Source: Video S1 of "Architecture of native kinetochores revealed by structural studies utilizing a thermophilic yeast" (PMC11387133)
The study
The authors purify native kinetochores, the protein assemblies that link chromosomes to spindle microtubules, from the thermophilic yeast Kluyveromyces marxianus (through epitope-tagged Dsn1, from benomyl-treated cells) and examine them by electron microscopy, cryo-electron tomography and AFM.

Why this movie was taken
Slow AFM scans gave still images of particles; high-speed AFM was used to follow individual particles over time. A kinetochore sample on mica is imaged in buffer, in tapping mode. There is no fluorescent marker: colour is height above the surface, dark (low) to light (high). Single panel. The matching figure states about 1 s per frame, a 0 to 10 nm height scale and a 30 nm scale bar; whether these apply exactly to this file is unsure, and no clock is printed. Many stored frames are repeats.

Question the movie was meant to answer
What, if anything, happens to the shape of an individual particle over successive scans?

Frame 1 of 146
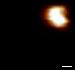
The kinetochore is the machine that couples a chromosome to the spindle. In budding yeasts, inner proteins of the CCAN sit on the centromeric nucleosome. The Mis12 complex, which contains the tagged Dsn1 used here as the purification handle, joins them to the outer layer of Spc105 and rod-like Ndc80 complexes that grip the microtubule, helped by the ring-forming Dam1 complex. Many weak, flexible contacts let the assembly hold a microtubule end as it grows and shrinks. Benomyl removes microtubules, so these particles come from cells whose kinetochores were probably mostly unattached. The experiment asks whether one isolated particle holds a fixed shape or rearranges on mica in buffer.

At the start, a single particle lies compact and alone on bare mica, roughly 60 nm across if the 30 nm bar applies. Its mass is uneven: a tall body runs diagonally into a tapered corner, while a lower pocket on one flank is partly enclosed by a thinner rim, giving a hooked, perhaps partly open-ring outline. Much of the body is at the top of the height scale, so its internal subunits cannot be separated, and tip width broadens the edges. The hook could be a folded multi-lobed assembly or a partial ring; height alone cannot say which proteins form it.

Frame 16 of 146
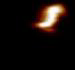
The particle does not hold one shape: it opens from a compact hook into an extended, roughly S-shaped chain that stays continuous. The change has an order. The tall body first narrows and the thin rim beside the pocket fades, while a low ledge appears along the base. Then the tapered corner is gone, and a slim arm reaches out from the base on the opposite flank, joined by a narrow stalk to the upper lobe. End to end it now spans roughly 90–100 nm, if the bar applies.

Segments that move while staying connected suggest stiff modules joined by flexible linkers, as known for kinetochore subcomplexes, and favour a folded assembly over a fixed partial ring. The arm may be the old corner swung across or material unfolded from beneath; the scans are too sparse to tell. It is probably too tall for a single Ndc80 rod. Thermal motion and mica adhesion probably drive the opening, though tip pushing or some loss of material remains possible.

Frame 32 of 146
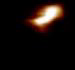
The kinetochore particle keeps rearranging, and its opening is not one-way. The slim arm at the base first gathers into a tall, rounded lower lobe, so the S becomes two lobes joined by a slight waist. That lobe then draws out again into a slanting arm, while the upper lobe becomes broader and the S-bend is lost, leaving a thick head with a tapering tail and a low ledge beneath it.

The head stays a coherent body while the lower part alternates between bunched and extended, which fits a sturdier module flexibly linked to a more mobile one. Because the lower lobe regains bulk with no other visible material on the mica, folding or tilting explains the earlier thinning better than permanent loss. The reversals favour thermal motion between weakly held states over steady flattening onto mica, though the tip may still be pushing, and movement during a scan could exaggerate the thin arm. The proteins in each part remain unidentified.

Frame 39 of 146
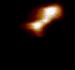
The kinetochore particle now separates into two lobes held by a narrower connector, which supports the idea of distinct modules on a flexible link. The thick tail that merged with the head has become a rounded lobe farther out, while the link behind it has narrowed and dropped to about three quarters of the lobes' height, as if mass had drawn to either side of it. The link is therefore still tall, and it carries a small bump, perhaps a folded domain along it, though it is only a few pixels wide. The two lobes need not belong to one kinetochore: preparations from this yeast also contain doublets, which nuclease reduces from roughly 40% to 20%, so DNA may join some of them (PMC12226651).

The head stays in place, so the lower module has swung or slid outward rather than the whole particle drifting. The head is not rigid, however: its tall core shrinks while a low shelf widens along its flank, probably as flexible material spreads or tilts onto the mica. This two-lobed form resembles the earlier one but has a sharper waist, consistent with thermal fluctuation between related shapes. Tip drag could also have stretched the link, and no detachment is visible.

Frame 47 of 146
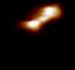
The kinetochore particle keeps its two-module layout while the outer lobe swings about the head. The lobe moves sideways across the mica, but its distance from the head grows only slightly, so this is mostly pivoting with little stretching. The connector straightens from a kinked path into a smoother, slanting bridge, and its small bump shifts the same way and becomes elongated. That fits a domain carried on the tether, although a few pixels cannot prove it.

The low foot beneath the outer lobe disappears as the lobe moves, probably because a flexible part lets go of the mica or folds back under the lobe. The head stays anchored and becomes rounder, still bordered by its low shelf. The tether's survival through this swing supports a flexible hinge near the head and shows no sign of imminent separation. The swing appears as a single step between distinct images, so its path is unseen; thermal motion is the likely driver, though a push from the tip could produce the same displacement.

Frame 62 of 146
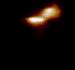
The kinetochore particle first pulls taut, then partly folds back as its outer module moves in toward the head. The head initially stretches along the particle's long axis, its tall core narrowing beside the low shelf, while the bump on the tether persists as a separate peak. In the next distinct image the outer lobe has become a narrow, tall bar lying where the tether's outer part was, the bump is gone, and the centre-to-centre distance has shrunk by roughly a sixth.

The tether, bump included, has probably slackened or folded against the outer lobe, so this link can shorten as well as swing. The same step costs the particle about 30% of its apparent bulk, mostly from the head, which stays in place but becomes lower and smaller. Some weakly held material may have left, or the head may have tilted or been pressed down; clipped heights and an uncertain baseline prevent a true volume. Low material still joins the modules, so they have not separated. Thermal rearrangement is likely, but movement during the scan, or a push from the tip, could have narrowed the bar.

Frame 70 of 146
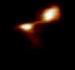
The kinetochore particle re-extends: its outer module moves away from the head again and the folded tether pays back out. The centre-to-centre distance grows by about two thirds, and the broad junction at the last view becomes a thin, slightly bowed strand, low but continuous. That the link reappears intact supports the idea that it had folded or slackened against the outer lobe, and makes permanent collapse unlikely. Its slight bow suggests it is not pulled fully straight.

The outer module shortens from a bar into a compact wedge, probably because tether material no longer lies against it. The head regains a tall core while staying near its old place, so its loss of height was reversible, as tilting would be. The particle's overall bulk recovers only a little, however, so loss of some material at the last step remains possible. A faint, low trail now reaches from beneath the outer lobe onto the mica, perhaps a flexible segment unfolding, though it could be tip-dragged material or a scan trail. Thermal motion can explain the reversal, but tip pushing could also have stretched the link.

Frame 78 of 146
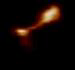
The kinetochore particle extends further: the outer module moves outward and swings slightly, adding roughly a sixth to its centre-to-centre distance from the head. The extra length seems to come partly from the head, whose near edge now tapers into a thicker tether base, as if flexible material were paying out. The link remains continuous and gently curved, so it is probably not pulled fully taut.

The low trail moves with the outer module and now lies directly beneath it instead of slanting off to one side. Material left stuck on the mica would have stayed behind, so this weakens the idea of tip-dragged debris and favours an attached, mobile segment, although a scan trail remains possible.

The outer module becomes lower and less bulky, probably by tilting or unfolding. The head loses height too, so a shared change in tip force or height offset could contribute. Thermal motion or tip pushing could drive the extension.

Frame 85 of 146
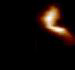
The kinetochore particle refolds and swings: its outer module apparently crosses to the opposite side of the head, through roughly a right angle, and its centre-to-centre distance falls by about half. The head stays near its old place, and the thin tether gives way to a thick, tall arm bent sharply at the head's lower edge. The slack tether has probably folded into this arm or back into the head, which puts a flexible hinge there. The mica where the module lay is now bare. The move is a single step, so loss of that module and emergence of a different arm cannot be excluded.

The low trail again accompanies the module, now slanting from its far end to the image border. This further favours an attached, flexible segment, perhaps cut off by the field, over a scan trail. Both modules look taller again, through refolding or a shared height offset. Thermal motion fits the reversal, but a tip push could have caused so large a jump.

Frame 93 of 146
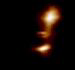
The kinetochore particle unfolds again: its outer module swings back through roughly 45–50°, and its centre-to-centre distance from the head about doubles. The bent arm has gone from the head's edge, leaving bare mica there, while a slanting bar reappears far out on the earlier side. This makes loss of the module at the last view unlikely and supports a reversible fold at the hinge beside the head. The head becomes rounder but stays anchored, as before.

The tether is now uneven: thicker near the head, then a sideways bump, then a very low strand to the outer module. The bump's return partway along the tether revives the idea of a small domain there, though a recurring fold fits too. Its split into thin horizontal streaks suggests it moved between scan lines. Separation cannot be judged from so faint a strand. The long low trail is no longer evident, so it has folded away or was partly a scan effect. Thermal swinging or tip pushing could explain the jump.

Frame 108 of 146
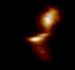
The kinetochore particle first splays its outer module, then folds it back toward the head. The module opens into two prongs joined at one end, while the tether's bump draws in closer to the strand. The fork could be two subdomains parting, but a single module moving between scan lines would look similar.

In the next distinct image, the outer module has swung about 20° and moved inward, cutting its distance from the head by roughly a quarter. It now lies as a tall bar against a thinner strand near the bump's old site, probably tether folded alongside it. The head stays anchored, but its tall core shifts toward the tether and tapers into it, with only a short, low link to the bar.

The low trail returns, reaching outward from the bar across and beyond the module's former place. Its recurrence favours a flexible segment over a scan effect, though material left on the mica is possible. Thermal folding fits this repeated shortening; tip pushing remains an alternative.

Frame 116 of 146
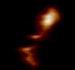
The kinetochore particle re-extends: its outer module moves almost straight away from the head, and their separation grows by roughly 70–85%, depending on where its centre is taken. The folded tether has probably paid out again, but this time a dark gap interrupts it. A low strand runs from the head to a thin streak near the bar's former place, and beyond that no link stands clear of the mica. The tether may be too thin or too mobile to register, as the streak's short span of scan lines suggests, or it may have broken. In AFM of nucleosomes, DNA arms can vanish for a time when they lift off mica (PMC10823521). Only a later return of the module with the head would favour continued attachment.

The outer module loses height and opens into a bent chain, a wedge followed by a smaller lobe and a tapering end. This probably reflects unfolding, and the low trail may be part of that chain, now taller and displaced sideways. Everything beyond the head also loses about a third of its apparent bulk while the head keeps its own. This rules out a uniform height offset and leaves either loss of material or segments too low or too mobile to register. The head stays anchored while its tall core moves back toward its centre. Thermal opening or tip pulling could explain the extension.

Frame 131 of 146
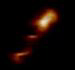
The kinetochore particle refolds its outer module while the tether stays extended. In a single step the bent chain gives way to a compact wedge, its smaller lobe and tapering end drawn up, and in the next step the wedge thins into a bent bar with a low flank. The module swings outward by about 9°, but its distance from the head barely changes, so rearrangement within it dominates. Its apparent bulk falls to little more than half over these two steps while the head's stays nearly constant. The chain's end may have folded under or flattened, but that alone should not remove so much bulk, so some loss or fast, unseen motion is likely.

Attachment remains undecided. Faint low material reaches from the module part of the way toward the tether's bump, but a gap close to the height of bare mica remains. The bump does not follow the module's swing, and its later shift resembles the head's, so it may be drift.

The head stays anchored but elongates into two unequal parts with a slight waist, the taller one on the tether side. This suggests the head also contains flexibly joined parts. Thermal motion could drive both changes, as could tip force.

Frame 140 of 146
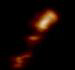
The kinetochore particle's outer module unfolds again and reaches slightly farther from the head, lengthening their separation by roughly a tenth in a single step. The bent bar opens into a low chain: a thin arm points back toward the tether, a broader body follows, and a small lobe reappears at the far end. The module becomes about a third lower but covers more mica and keeps nearly the same apparent bulk, as expected if the same mass is spread more thinly. The lobe's return favours its having been folded under or flattened at the last view. The module still has only about 60% of the bulk it had as a bent chain at frame 116, however, so earlier loss of material is not ruled out.

The tether's bump thickens and shifts about 5 nm outward, the same general direction as the module. This fits continued attachment, but the shift is small and a dark gap still separates them, so a break is not excluded.

The head stays anchored and its waist softens as the tall core lengthens toward the tether, probably because its two parts have shifted against each other. Thermal motion could explain these small changes, as could tip force.

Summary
The kinetochore joins chromosome to microtubule through stiff subcomplexes linked by flexible segments. Here one isolated particle, with no microtubule visible, rearranges on mica. The file holds 19 distinct scans, each repeated for 7–8 frames, so it covers about 18 s if scans took 1 s. Times are frame numbers; sizes assume the 30 nm bar.

The particle starts as a compact hook about 70 nm long (1), opens into an S-shaped chain of nearly 100 nm (16), and partly re-bunches (by 32). It then resolves into a head and an outer module on a connector (39). The head creeps only about 25 nm from then on, while the outer module swings (47), folds inward (62), extends on a thin tether (70–78), folds back sharply (85), swings out (93), and folds again (108). From 116 it lies far out and changes shape internally, with a dark gap in the tether. Head and outer module are about 50 nm apart at 39, 90 nm at 78 and 140 nm at 140. Thermal motion on flexible links is the likely driver; tip pushing is the main alternative.

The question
The particle does not keep one shape. It opens from a compact body into modules on a tether, and these swing, fold and re-extend. Frames 1, 16 and 39 show the opening; 62 to 70, 78 to 85 to 93, and 93 to 108 to 116 show shortening and re-extension, so some changes are reversible. The compact starting form never returns in any of the 19 scans.

The movie answers clearly that shape changes, but only partly how. Paths between scans are unseen. In other systems, high-speed AFM tips can break even very strong protein bonds (PMC7496922), so tip force cannot be dismissed. The dark gap at 116–140 leaves late attachment unproven, and no protein can be identified. Another AFM file of this study, probably a second particle, also shows a head, thin tether and small outer module. After its first few scans their separation and direction stay nearly steady over about 50 scans. The layout may thus be common, while the strong folding seen here need not be.

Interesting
1. Reversible folding runs alongside a stepwise fall in apparent bulk. About 30% goes at 62, mostly from the head, and the total never returns to its early level. From 70 the head's bulk stays nearly steady, while the outer module shrinks to about 60% of its frame-116 bulk by 140. Weakly held material may be leaving, or spreading too low or moving too fast to register. Good confidence in the fall, low in the cause, since heights are clipped and bulk also varies with pose (78 to 85). Test: measure volume and length in many particles at several tip forces, with and without mild crosslinking.

2. The head and outer module might be two kinetochore units, not parts of one. Preparations from this yeast contain doublets that nuclease reduces from roughly 40% to 20% (PMC12226651). The tether at 70–78 is only 2–3 nm tall if the height scale applies, so DNA or a single coiled coil is possible, and an Ndc80 rod is about 60 nm long (PMC9993044). Against a doublet, those in tomograms are about 375 nm long, this particle reaches only about 180 nm, and its outer module is small. Low confidence. Test: repeat with nuclease-treated particles, and tag Dsn1 or Ndc80.

3. A bump recurs along the tether (39–55, 93–101, 116–140). It could be a small domain between flexible segments, or a fold that re-forms. Low to moderate confidence. The head also develops two unequal parts (131–140), perhaps hinged subassemblies; low confidence, since tip shape and tilting could mimic this. Test: faster scans with a sharper tip, and labels on Mis12 complex and CCAN proteins.

